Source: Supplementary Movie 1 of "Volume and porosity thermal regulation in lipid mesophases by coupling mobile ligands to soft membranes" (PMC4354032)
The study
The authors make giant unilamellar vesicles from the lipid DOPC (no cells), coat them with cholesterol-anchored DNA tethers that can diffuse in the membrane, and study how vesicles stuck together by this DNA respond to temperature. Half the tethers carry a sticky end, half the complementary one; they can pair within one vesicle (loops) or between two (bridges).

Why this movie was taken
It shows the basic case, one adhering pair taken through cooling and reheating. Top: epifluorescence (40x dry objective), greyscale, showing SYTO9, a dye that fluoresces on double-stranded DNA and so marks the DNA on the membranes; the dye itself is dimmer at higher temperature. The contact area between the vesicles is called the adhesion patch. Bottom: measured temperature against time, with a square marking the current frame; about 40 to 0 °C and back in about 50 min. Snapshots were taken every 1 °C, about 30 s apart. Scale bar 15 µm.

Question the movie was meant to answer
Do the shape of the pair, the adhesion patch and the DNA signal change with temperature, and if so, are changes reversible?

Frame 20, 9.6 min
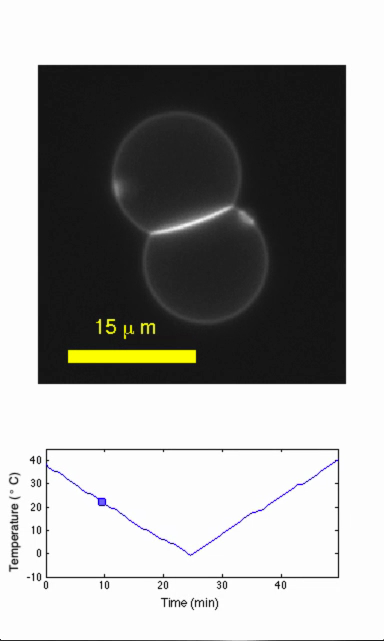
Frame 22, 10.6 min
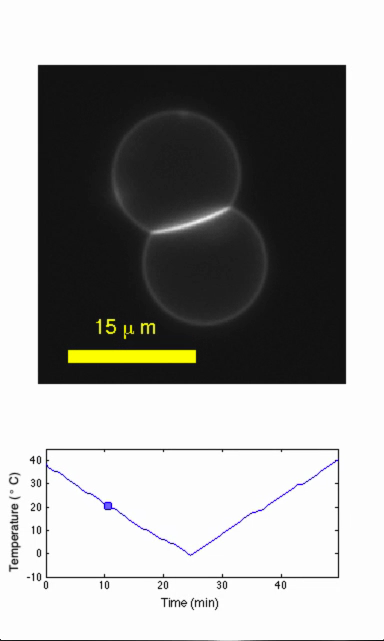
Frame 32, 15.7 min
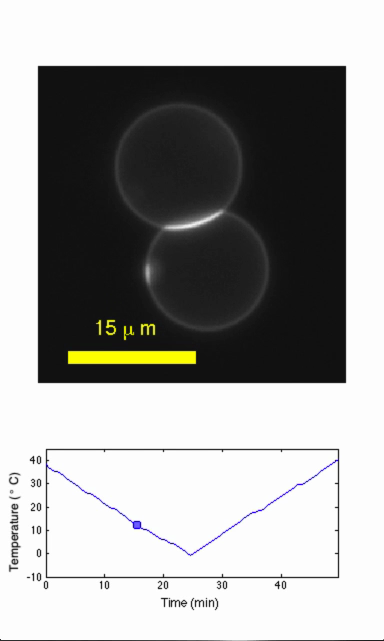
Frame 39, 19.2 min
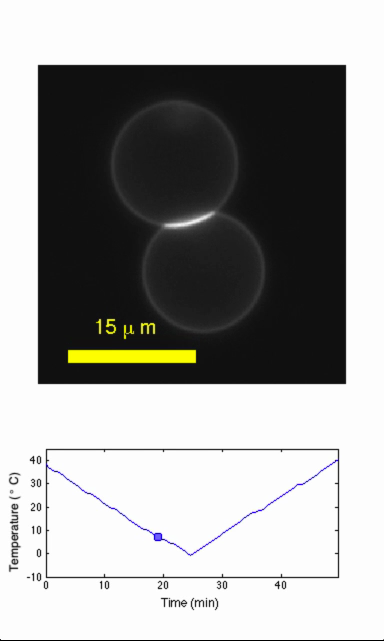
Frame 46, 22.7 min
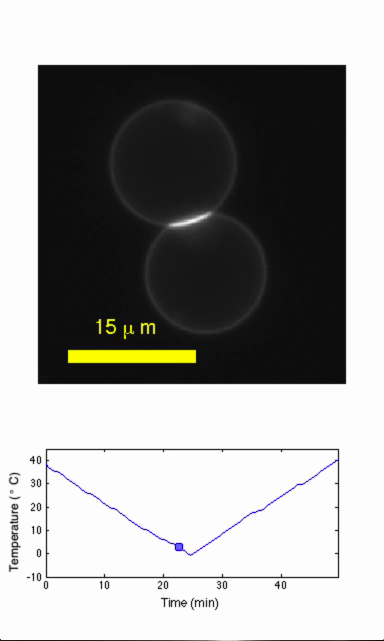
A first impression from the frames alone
The hysteresis has the opposite sign to bridge pinning or sample thermal lag. Frames: at matched temperature the patch is narrower during cooling than during warming (about 7.8 against 9.7 µm near 15 °C, about 8.8 against 10.3 µm near 19 °C). The gap is small near 0–5 °C and gone by about 31 °C. Established reasoning: bridges that pin the contact edge or open slowly would leave the patch too wide on cooling and too narrow on warming. A sample lagging behind the thermometer would do the same. Inference: another slow variable changes in the cold and relaxes on warming, such as vesicle volume, hidden membrane area or adhesion strength. Simple water exchange is not an easy answer, because water usually crosses fluid bilayers quickly at this vesicle size and membrane tension is a weak osmotic drive in ordinary buffer. Brief tension pores that leak solute would act differently, but would probably leave a lasting volume loss. A thermometer lagging behind the sample would give the observed sign, but a fixed lag should not vanish above 31 °C.

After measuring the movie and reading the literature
Cooled vesicle pair stays altered until rewarmed
In the one vesicle pair filmed, over one cycle, the contact was narrower during cooling than during rewarming at the same temperature, and the difference was gone above about 31 °C; the cause, possibly a small shift in the vesicles' volume relative to their membrane area, was not tested.

The loop is there in the one pair filmed, over one cycle; its cause could not be tested. Repeated cycles, temperature holds, a sensor in the sample and an encapsulated dye would be needed.

The contact is 7.6 µm wide at 15 °C while cooling and 9.6 µm while warming, and the bright DNA line shows the same. The gap is 29% at 10-15 °C and -0.03±0.12% above 31 °C. The two ramps meet at the coldest point.

The first reader's sign argument holds: pinned bridges or a sample lagging its thermometer would give the reverse loop. A thermometer lagging the sample gives the right sign and is less cleanly excluded than it first seemed: a 1.7-minute lag with a rounded turnaround removes most of the misfit, from 0.54 to 0.17 µm, though noise is 0.05 µm. It should leave a gap when hot, which is absent, and membrane area shows no matching shift at 5-10 °C.

Both vesicles have about 1.2% less volume for their area on warming at 15-20 °C. Vesicle 1 is nearly a sphere from 14.8 °C down while cooling, but only up to 8.8 °C while warming, which suggests cold tension changed it. Vesicle 2 is not a sphere until about 1 °C, yet shifts as much; this weakens the tension account. Fitted volume is lower on warming below 20 °C but higher above 25 °C, so I cannot say whether water was lost or membrane gained. At 31-38 °C vesicle 1 differs by -0.19% and vesicle 2 by +0.47%: the width closes, the vesicles only roughly.

The source paper largely anticipates the result. Methods and Supplementary Fig 8 describe a first-cycle loop of the same direction, attributed to pores or merging lipid, irreversible, and absent after conditioning. In Fig 4, one of seven data sets splits clearly into two unlabelled branches. The pair in Figs 2, 3 and Supplementary Fig 11 shows no clear loop. In the network movie one measured vesicle has the same sign at 11-38 °C, none at 5-7 °C and the opposite at 9-10 and 1 °C; it became faceted abruptly near 10 °C while cooling and its loop stayed open when hot.

What remains new is narrow: one smooth loop whose width closes when hot, in the movie that presents the basic case. Permanent leakage alone does not predict that. Also, Fig 1b cites this movie but shows -2.2 °C, which it never reaches.

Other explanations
Probabilities for the main cause; with 0.6 for reduced-volume change (pores/leakage or hidden area, not separable) and 0.15 for causes not listed.
1. Thermometer lagging the sample, right sign: 0.1. Test run and only partly against it: the best constant lag (1.3 min) cuts the misfit from 0.54 to 0.26 µm, and a lag with a rounded turnaround (1.7 min) to 0.17 µm, still above the 0.05 µm noise. Against: such a lag should leave a hot-side gap (about 0.6 µm by estimate; measured zero), and membrane area, a natural thermometer, is -0.30±0.06% and -0.07±0.08% at 5-10 °C where the width gap is 20% (a shift of about 5 °C would give roughly +0.6%). For: area is +0.4 to +0.9% at 20-30 °C. Fig 2's pair shows no clear loop at the stated rate.
2. Weaker or slower bridging on cooling: 0.1. Could affect vesicle 2, which is not spherical; does not explain vesicle 1's early sphere. Not tested, since brightness is display-rescaled.
3. Bridge pinning, or sample lagging the thermometer: 0.02, wrong sign.
4. Focus, tilt or scaling as the whole effect: 0.03; scale bar constant, and bright line shows the same loop.
Within the 0.6: permanent first-cycle relaxation exactly as Supp Fig 8 does not fit the hot closure or the absence of jumps; a tension-recruited hidden-area reservoir closes the loop naturally but has no direct evidence (moving bright lumps seen, not quantified).

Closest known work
PMC4354032 (opened, source paper) is the nearest: same direction of loop on a first cycle and the reduced-volume explanation. Left as new: in this one pair the loop is smooth and the width closes above about 31 °C, in the movie presented as the basic reversible case.
PMC4197780 (opened, passages): osmotic swell-burst cycles of giant vesicles with solute loss through transient pores; same tension-pore-volume link, driven by osmosis, no adhesion patch or temperature cycle.
PMC10859933 (opened, one passage): membrane invaginations as tension-buffering area reservoirs; relevant to the hidden-area version, no temperature or adhesion.
PMC2852866 (not opened, opening lines only): cooling-induced reversible aggregation of small vesicles.
Searches in checks found nothing closer; this covers open papers' titles and abstracts only.

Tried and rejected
Volume against area by absolute fit: not decisive; the sign of the volume difference flips from negative below 20 °C to positive above 25 °C, consistent with about 0.3% radius error. Reduced volume corrected for area expansion against time: the regain appears during early cooling with 1.0e-3 per K but late warming with 1.3e-3, so its timing is not established. Constant and smoothed thermometer-lag models: reduce but do not remove the loop. Movie 3 radius of the large vesicle: differences up to about 1.3 px of changing sign with focus changes, no conclusion. Brightness as thermometer: not used, display appears rescaled per frame. Plateaus near 18 and 30 °C: too short.

